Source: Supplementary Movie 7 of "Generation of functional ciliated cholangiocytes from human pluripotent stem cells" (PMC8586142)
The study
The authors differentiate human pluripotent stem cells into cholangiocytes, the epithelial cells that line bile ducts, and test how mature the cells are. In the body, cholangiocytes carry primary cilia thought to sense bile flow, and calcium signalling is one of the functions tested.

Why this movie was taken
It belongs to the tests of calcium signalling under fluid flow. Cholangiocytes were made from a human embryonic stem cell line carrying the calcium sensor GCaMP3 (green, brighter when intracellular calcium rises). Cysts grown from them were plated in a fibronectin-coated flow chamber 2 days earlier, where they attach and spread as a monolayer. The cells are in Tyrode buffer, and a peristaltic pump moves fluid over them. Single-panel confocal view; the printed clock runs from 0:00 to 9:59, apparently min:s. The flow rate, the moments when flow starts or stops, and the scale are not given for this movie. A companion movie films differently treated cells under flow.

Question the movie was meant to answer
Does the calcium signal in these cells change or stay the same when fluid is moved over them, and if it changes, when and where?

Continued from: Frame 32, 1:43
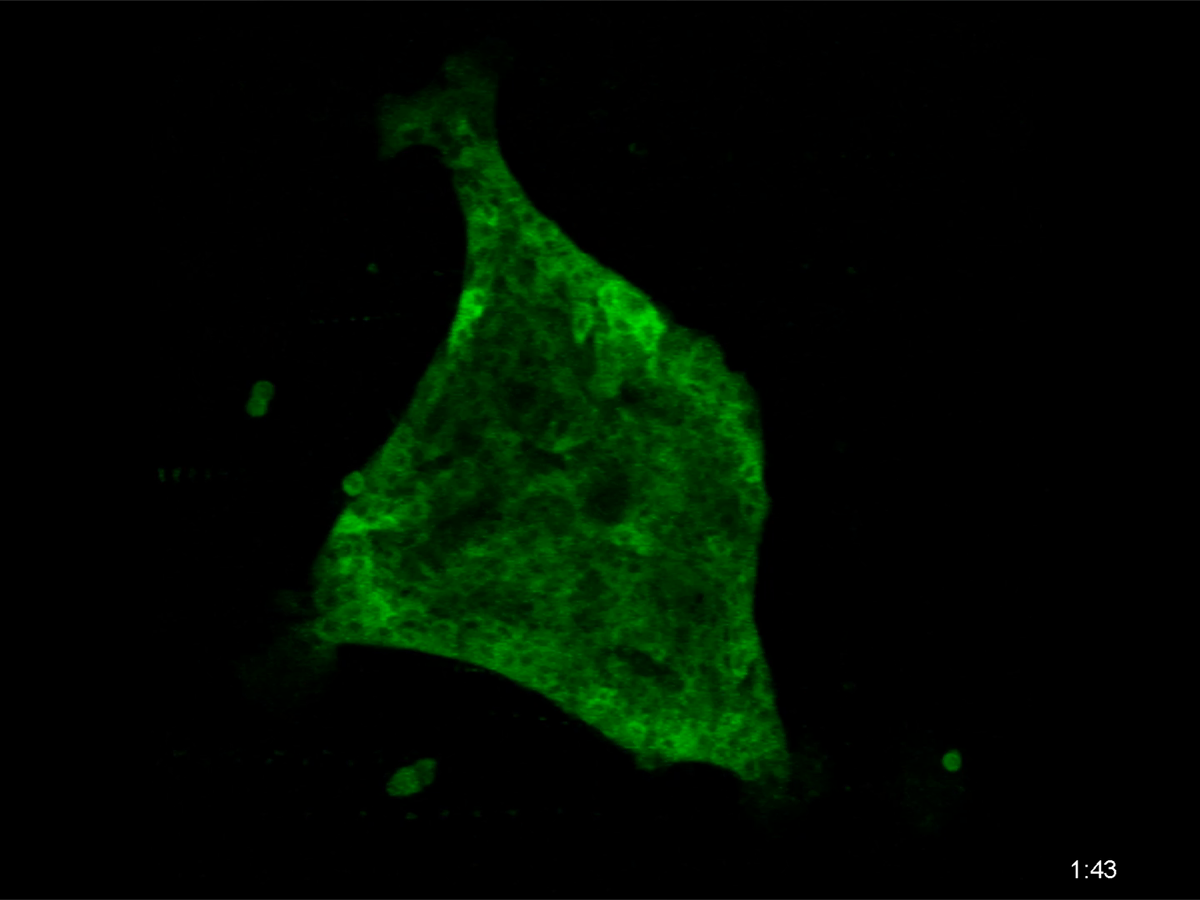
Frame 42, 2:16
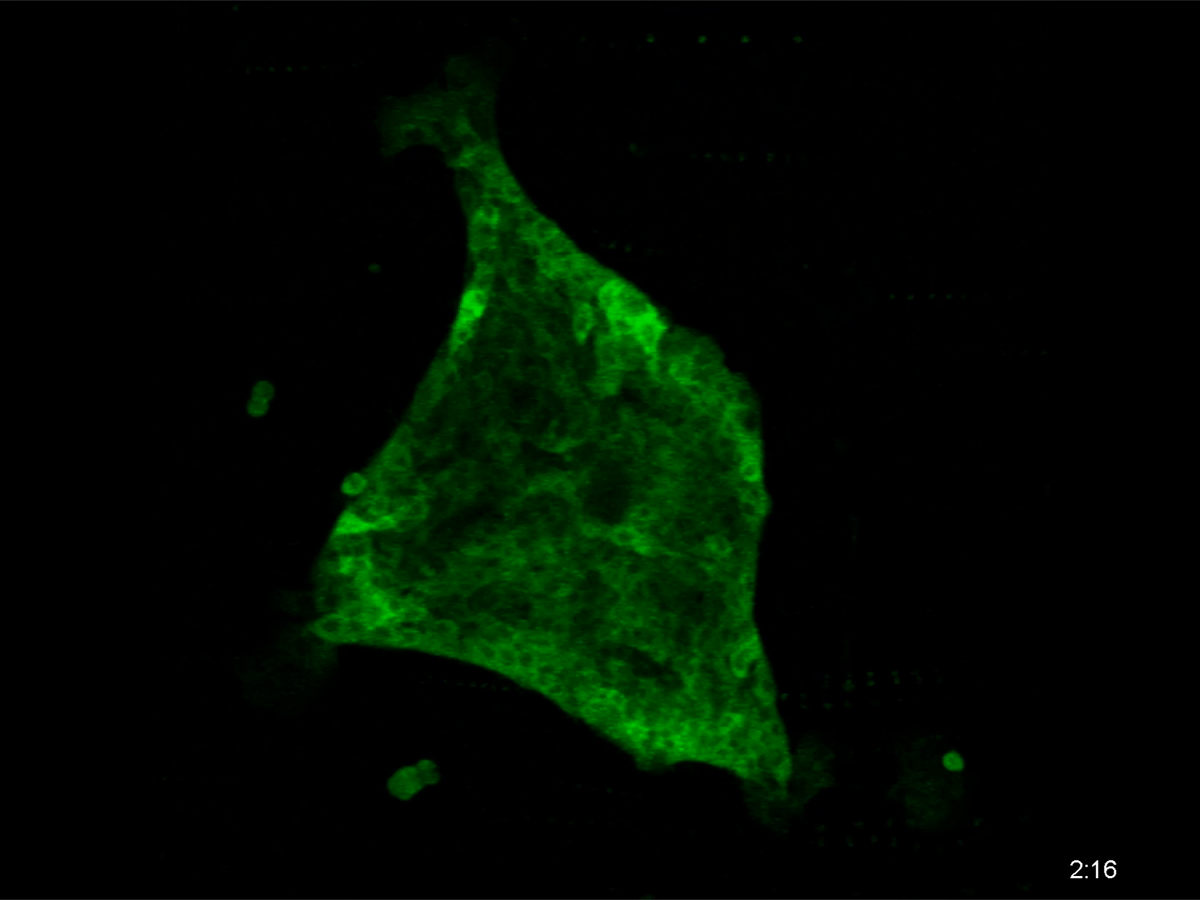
The cholangiocytes reach their calcium peak and turn downward. GCaMP3 levels off between about 1:46 and 2:02 at nearly four times its starting value, then slips to about 3.6 times by 2:16 while particles still flow past. A summit of only about 15 seconds fits entry or release that starts to adapt as pumps catch up. The upper interior and neck turn down first, the shoulder and lower corners slightly later. The rise had also been a little earlier in the neck, which reached half its gain near 1:09, than in the lower margin, near 1:21. That is a shallow, staggered response, with no moving front. The shoulder patch, the wedge-shaped cell below the rounded body and the opposite margin reach five to six times their starting level, the centre less than three. Fixed sensor content alone should not change that ratio, so these cells probably respond more strongly, although thickness and background could contribute.

The plane still drifts. Faint out-of-plane patches beyond the lower corner roughly double at 2:02, yet the sheet shows no matching step, so its signal is fairly insensitive to such shifts. The outline barely changes, and the island remains well attached.

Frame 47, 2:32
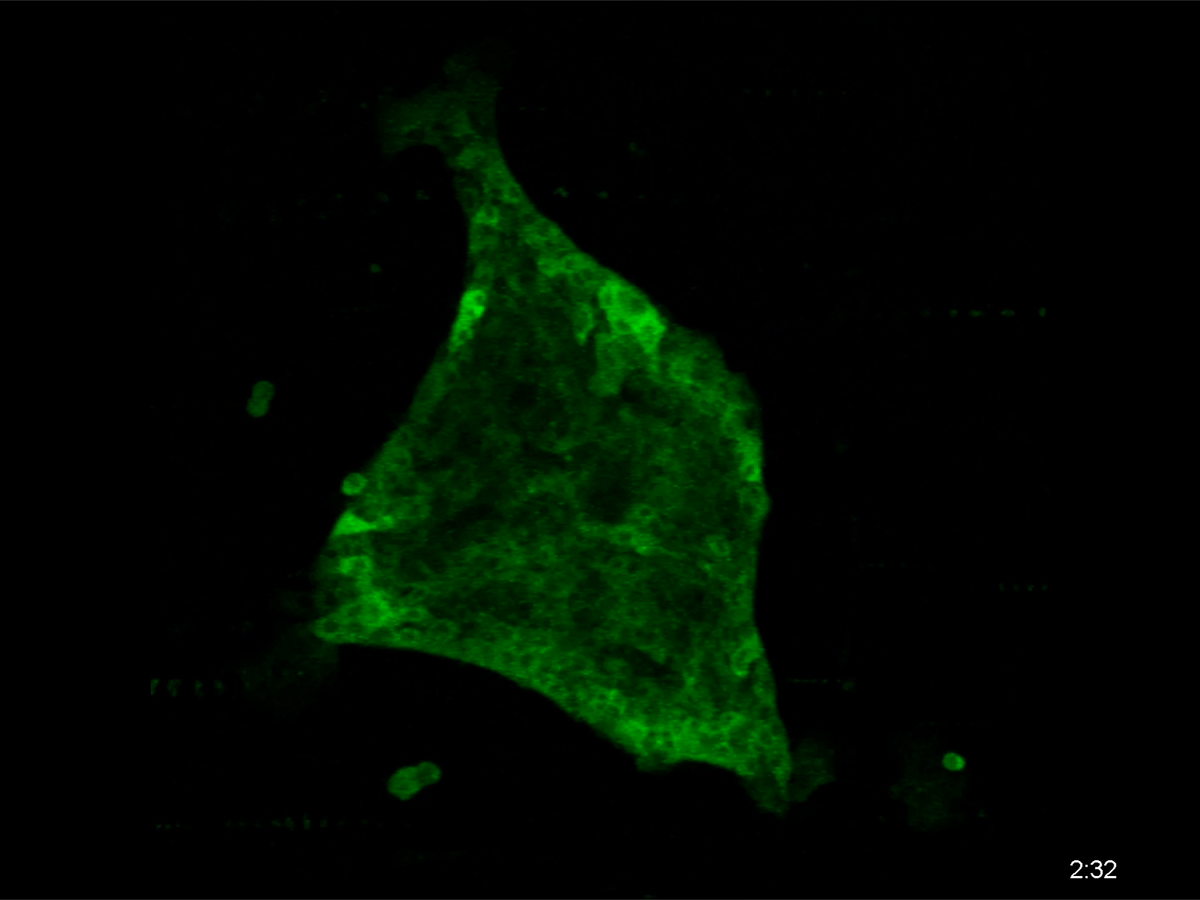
The cholangiocytes are losing calcium signal across the whole sheet while flow continues. GCaMP3 falls from about 3.6 to 3.2 times its starting level by 2:32, a steady decline with no wave. The interior, neck, shoulder patch and lower margin all dim by roughly a tenth. The opposite margin below the neck falls less, and the wedge-shaped cell below the rounded body barely changes. The strongest responders therefore remain conspicuous although most are already descending. Pumps clearing calcium as channels or purinergic receptors desensitise would give such a shared fall, with some cells lagging.

A moving focal plane is evident too: fine bright specks emerge in the interior from about 2:26, and cell outlines sharpen near the neck and lower corners. The specks resemble the fixed ones seen before the signal climbed, so aggregates or vesicles are probably becoming visible again as the surrounding signal falls.

No cell fires a transient, although particle rows continue on several sides. Ongoing flow is therefore not provoking repeated spikes or oscillations over these 16 seconds.

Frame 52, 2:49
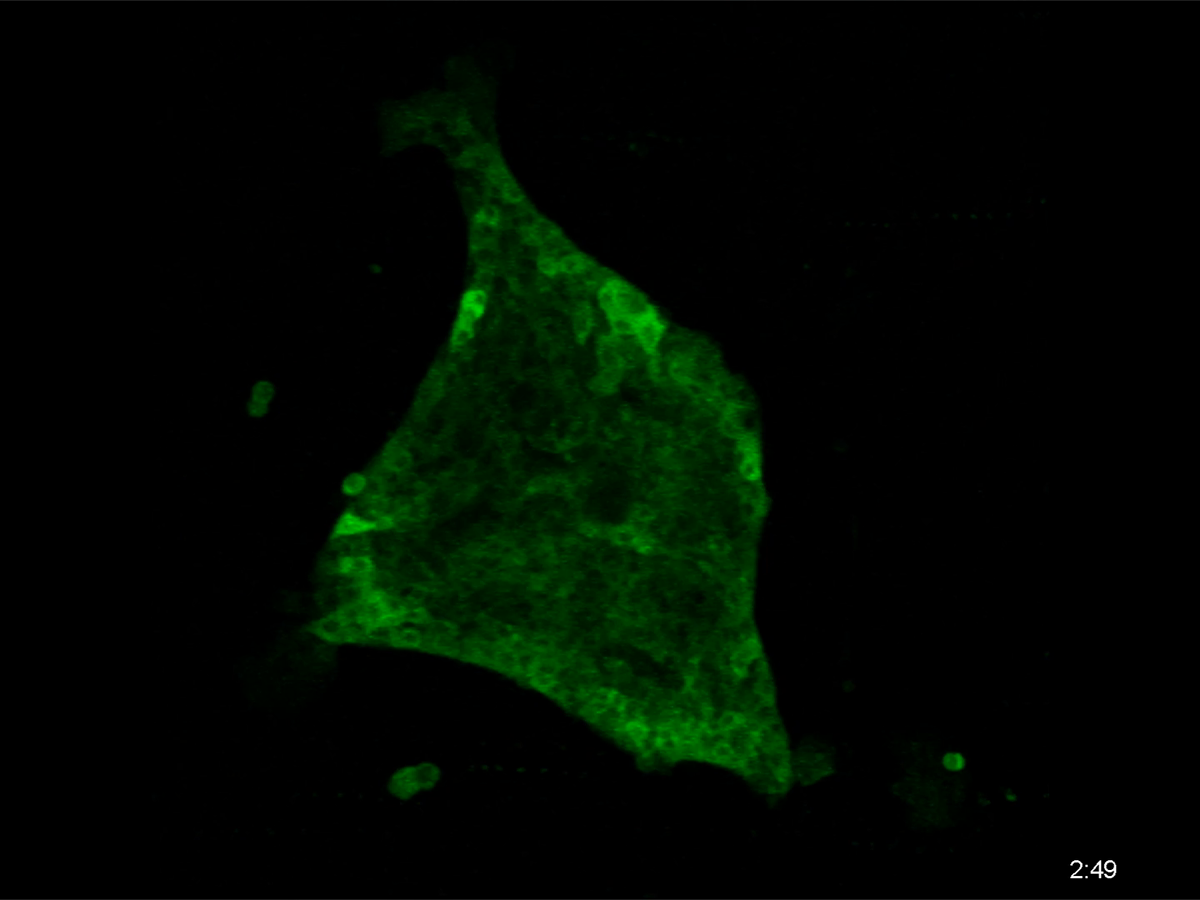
The cholangiocytes continue down from their calcium peak. GCaMP3 falls from about 3.2 to 2.9 times its starting level by 2:49, in the interior, lower margin, neck, shoulder patch and inward tongue alike. The wedge-shaped cell and the cells on the opposite margin lose least, so recovery runs at different speeds in different cells. A shared decline while particle rows still pass suggests adaptation to continuing flow, with entry channels or purinergic receptors desensitising while pumps clear calcium.

The downstream lower corner also changes shape. Its thin, flattened tip draws back by about 2:42, leaving a narrow point, while the flap beside it and the detached cells beyond stay in view. A focus shift should have affected those too, so the cell edge probably retracted, through lost adhesion or contraction.

The detached bodies follow their own courses, some dimming and others level, so uniform bleaching does not explain the fall. The body on the side margin fills in, a reminder that focus still moves a little. No cell fires a transient, and no wave crosses the sheet.

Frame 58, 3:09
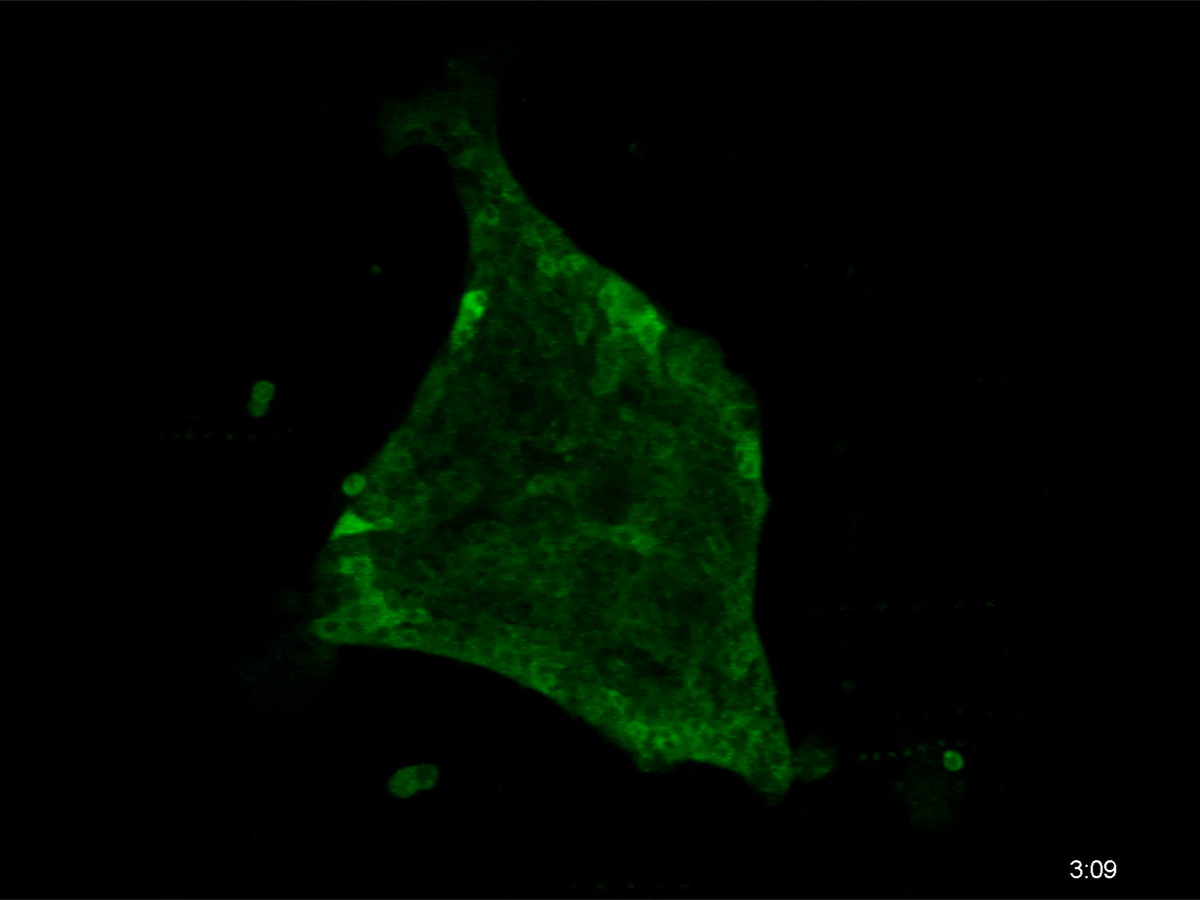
The cholangiocytes keep restoring low calcium under flow. By 3:09 GCaMP3 has fallen to about 2.5 times its starting level, roughly half of its peak gain, with no transient or wave. The shoulder patch now falls at least as fast as the rest of the sheet, while the wedge-shaped cell below the rounded body loses less and stays conspicuous. Entry easing while pumps clear calcium would produce this, with cell-to-cell differences in recovery. Small cell outlines and specks keep changing in clarity, so focus still adds minor changes. One lobe of the upstream detached pair begins to brighten again as the sheet dims, which argues against bleaching as the general cause.

The buffer's direction is now easier to infer. A large clump beyond the neck lies on the rounded-body side at 3:02 and, if it is the same one, on the shoulder side at 3:05, about an island's width farther on. Fluid therefore probably crosses the island toward the shoulder. Bright cells sit on both the upstream and downstream margins, which argues against a simple upstream-to-downstream gradient of response. No nearby cell flashes as the larger debris passes.

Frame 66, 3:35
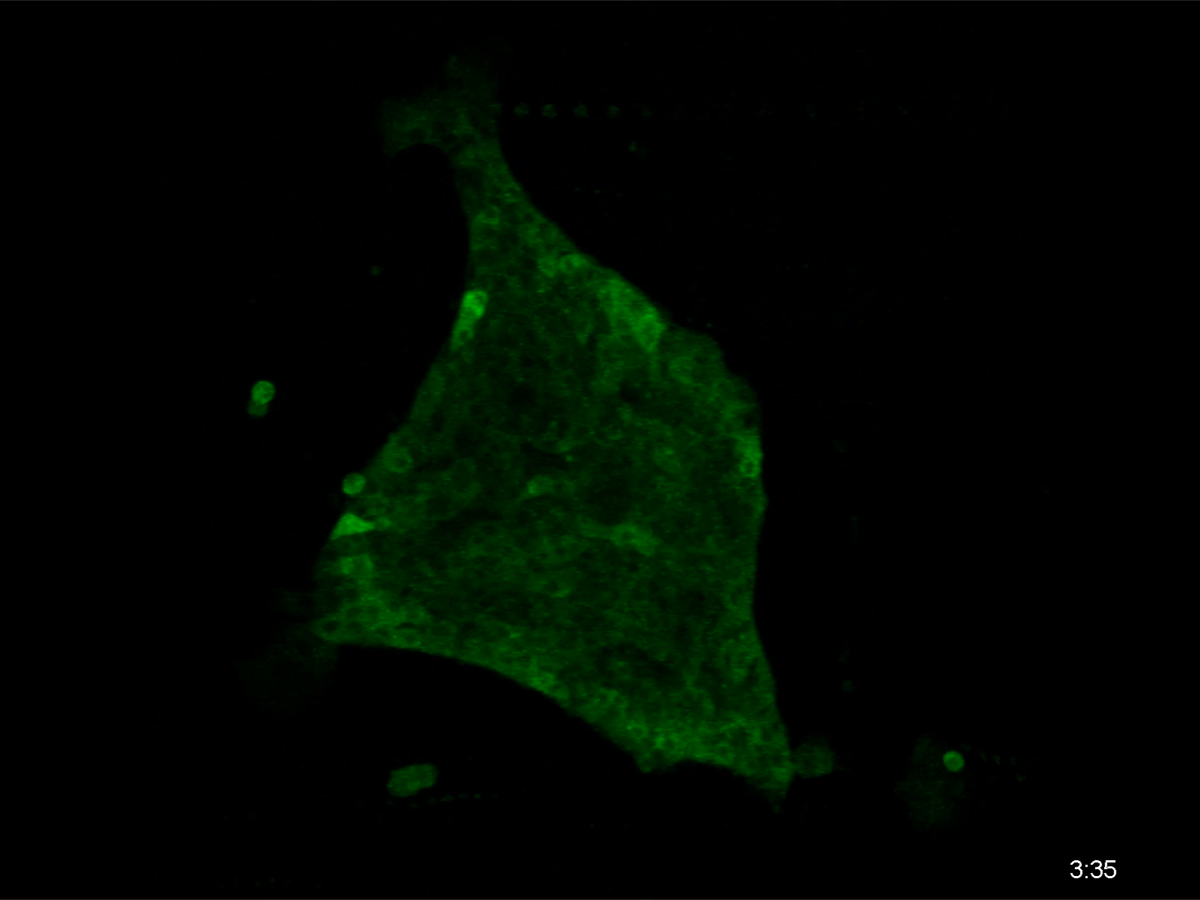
The cholangiocytes go on losing calcium signal while buffer flows, and the strongest responders now come down with the rest. By 3:35 GCaMP3 is about 2.2 times its starting level. The shoulder patch and inward tongue fall fastest and blend into their neighbours, and the side margin below the wedge-shaped cell fades too. The wedge-shaped cell and the bright cell on the opposite margin also dim, but remain the brightest in the sheet. Adaptation is therefore general, as entry weakens and pumps restore the resting level, with no cell group held permanently high.

Nuclear outlines soften in the neck and lower corners, so focus contributes a little. The upper lobe of the upstream detached pair instead brightens strongly, while the lobe touching it stays level. That rise in one cell, during a fall elsewhere, is probably a separate calcium increase, perhaps in a stressed cell losing control of calcium entry. It also argues against bleaching as the cause of the sheet's decline.

Two particle rows shift toward the shoulder side between 3:22 and 3:25, supporting the inferred flow direction. No cell of the sheet fires a transient as they pass.

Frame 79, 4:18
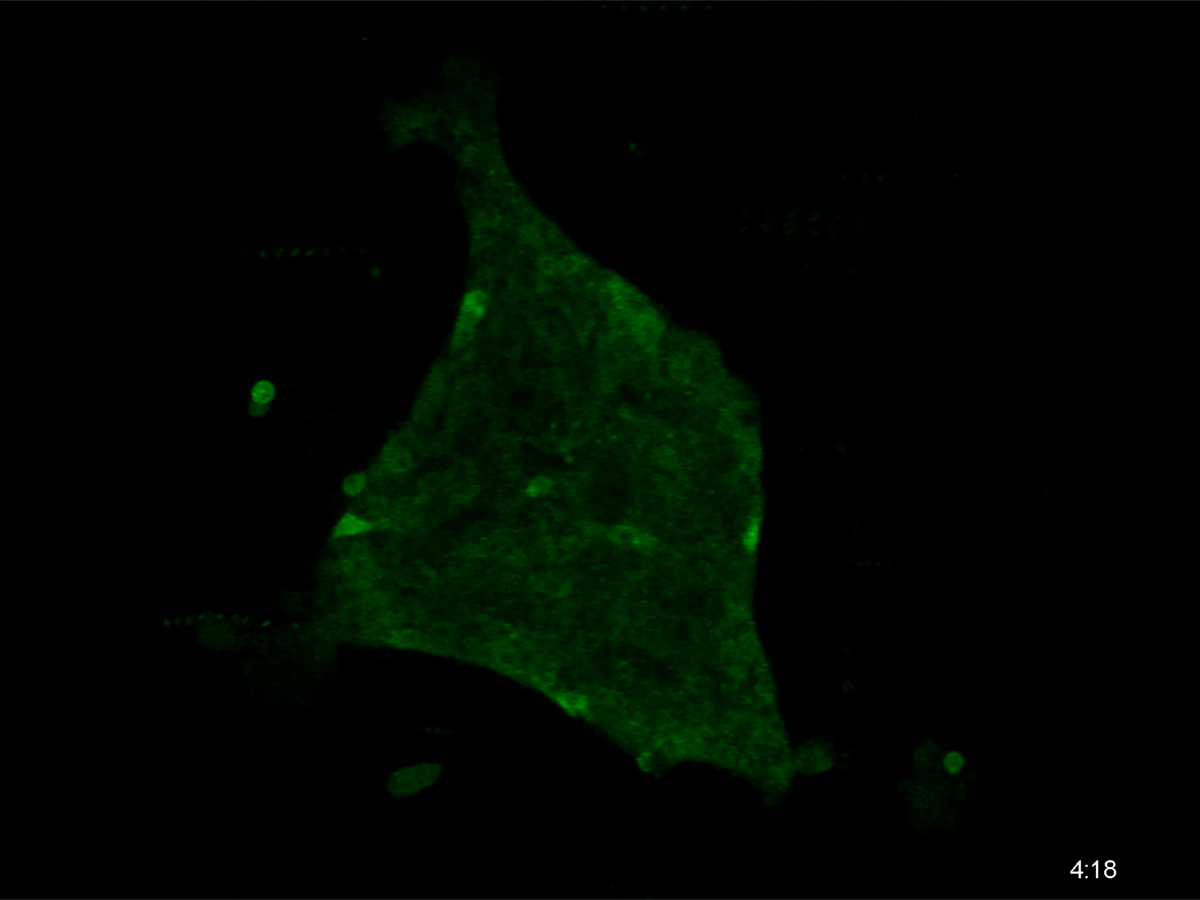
Single cholangiocytes now appear to raise their calcium, while the rest of the sheet keeps drifting down to about 1.9 times its starting level. On the lower margin, GCaMP3 nearly doubles in one cell or a tight pair between 3:58 and 4:05 and stays high through 4:18. A second, narrower cell on the downstream margin, well below the shoulder, lights up between 4:12 and 4:18. In the interior, a small cell near the elongated central patch brightens slowly against the general decline, although a focus change could help there. The two edge onsets take seconds and stay local, unlike the earlier shared climb, so neither focus drift nor bleaching explains them easily.

Inositol-trisphosphate-driven store release, or entry through stretch-activated channels in tensioned edge cells, could produce the edge rises. Neighbours do not follow, and the sites are far apart, which suggests independent firing, not a wave. Flow had been running for minutes, so it may have contributed, but spontaneous activity is equally possible. The downstream spot follows the cell's narrow outline, favouring a cell over lodged debris. A return to baseline would support calcium transients.

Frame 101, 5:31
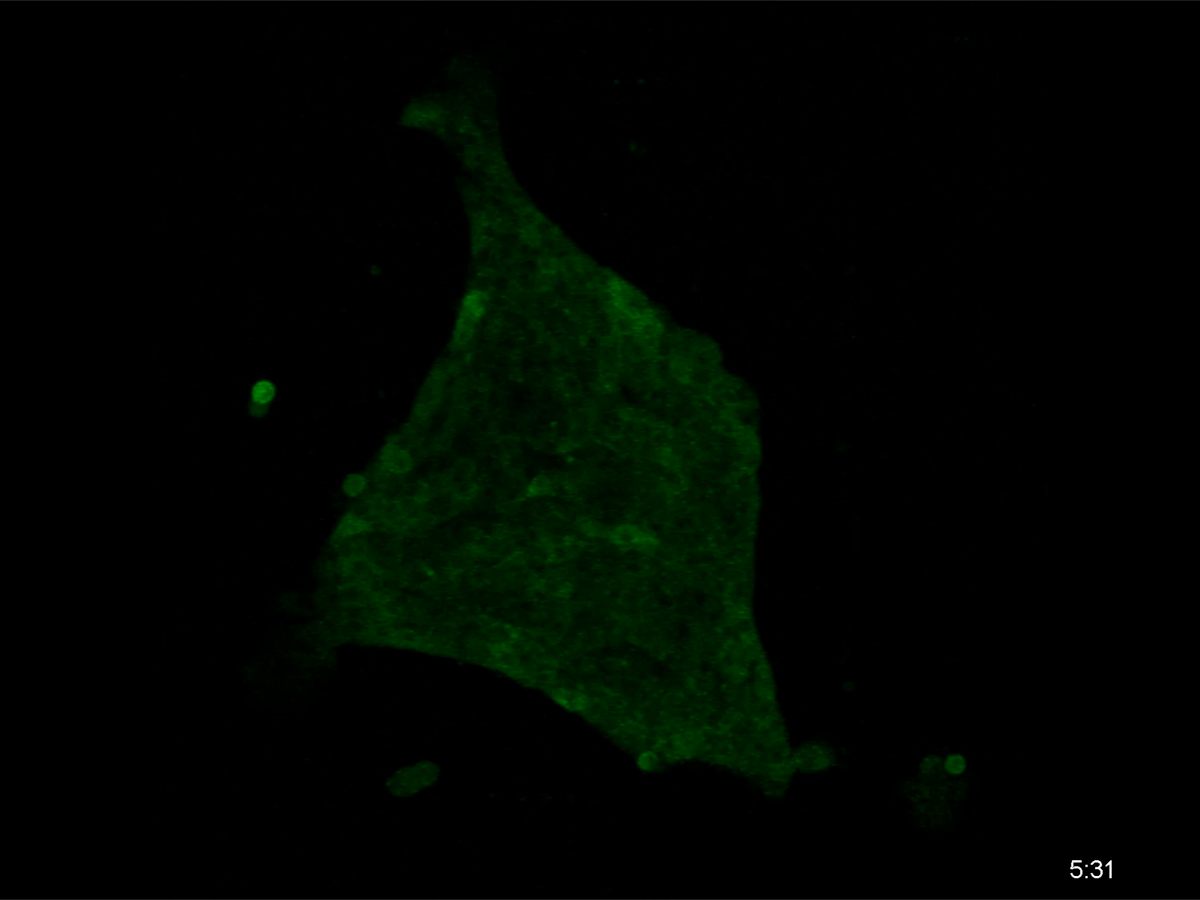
The downstream-margin cholangiocyte completes a calcium transient: its GCaMP3 signal peaks near 4:25, has fallen sharply by 4:31 and merges with its neighbours by 4:41, about 20 seconds after onset. That course fits brief store release or channel opening followed by pumping into the ER and out of the cell. The lower-margin cell or pair fades more slowly, still standing out at 4:55 and only slightly above its surroundings by 5:31. The small interior cell near the elongated patch peaks around 4:31 and then declines, probably a slower event of its own. None recruits neighbours.

The cell protruding upstream from the neck abruptly frees the lower part of its edge between 4:31 and 4:38, becoming pointed. It has probably lost an adhesion under contractile tension, with the pull of flow possibly helping.

The wedge-shaped cell loses about half its signal, mostly after 4:41, so sensor content alone did not set its brightness. The rest of the sheet drifts down to about 1.6 times its starting level, consistent with adaptation. The upstream detached body stays bright, which argues against uniform bleaching. Particle rows pass through at least 5:18, so the decline does not require flow to stop.

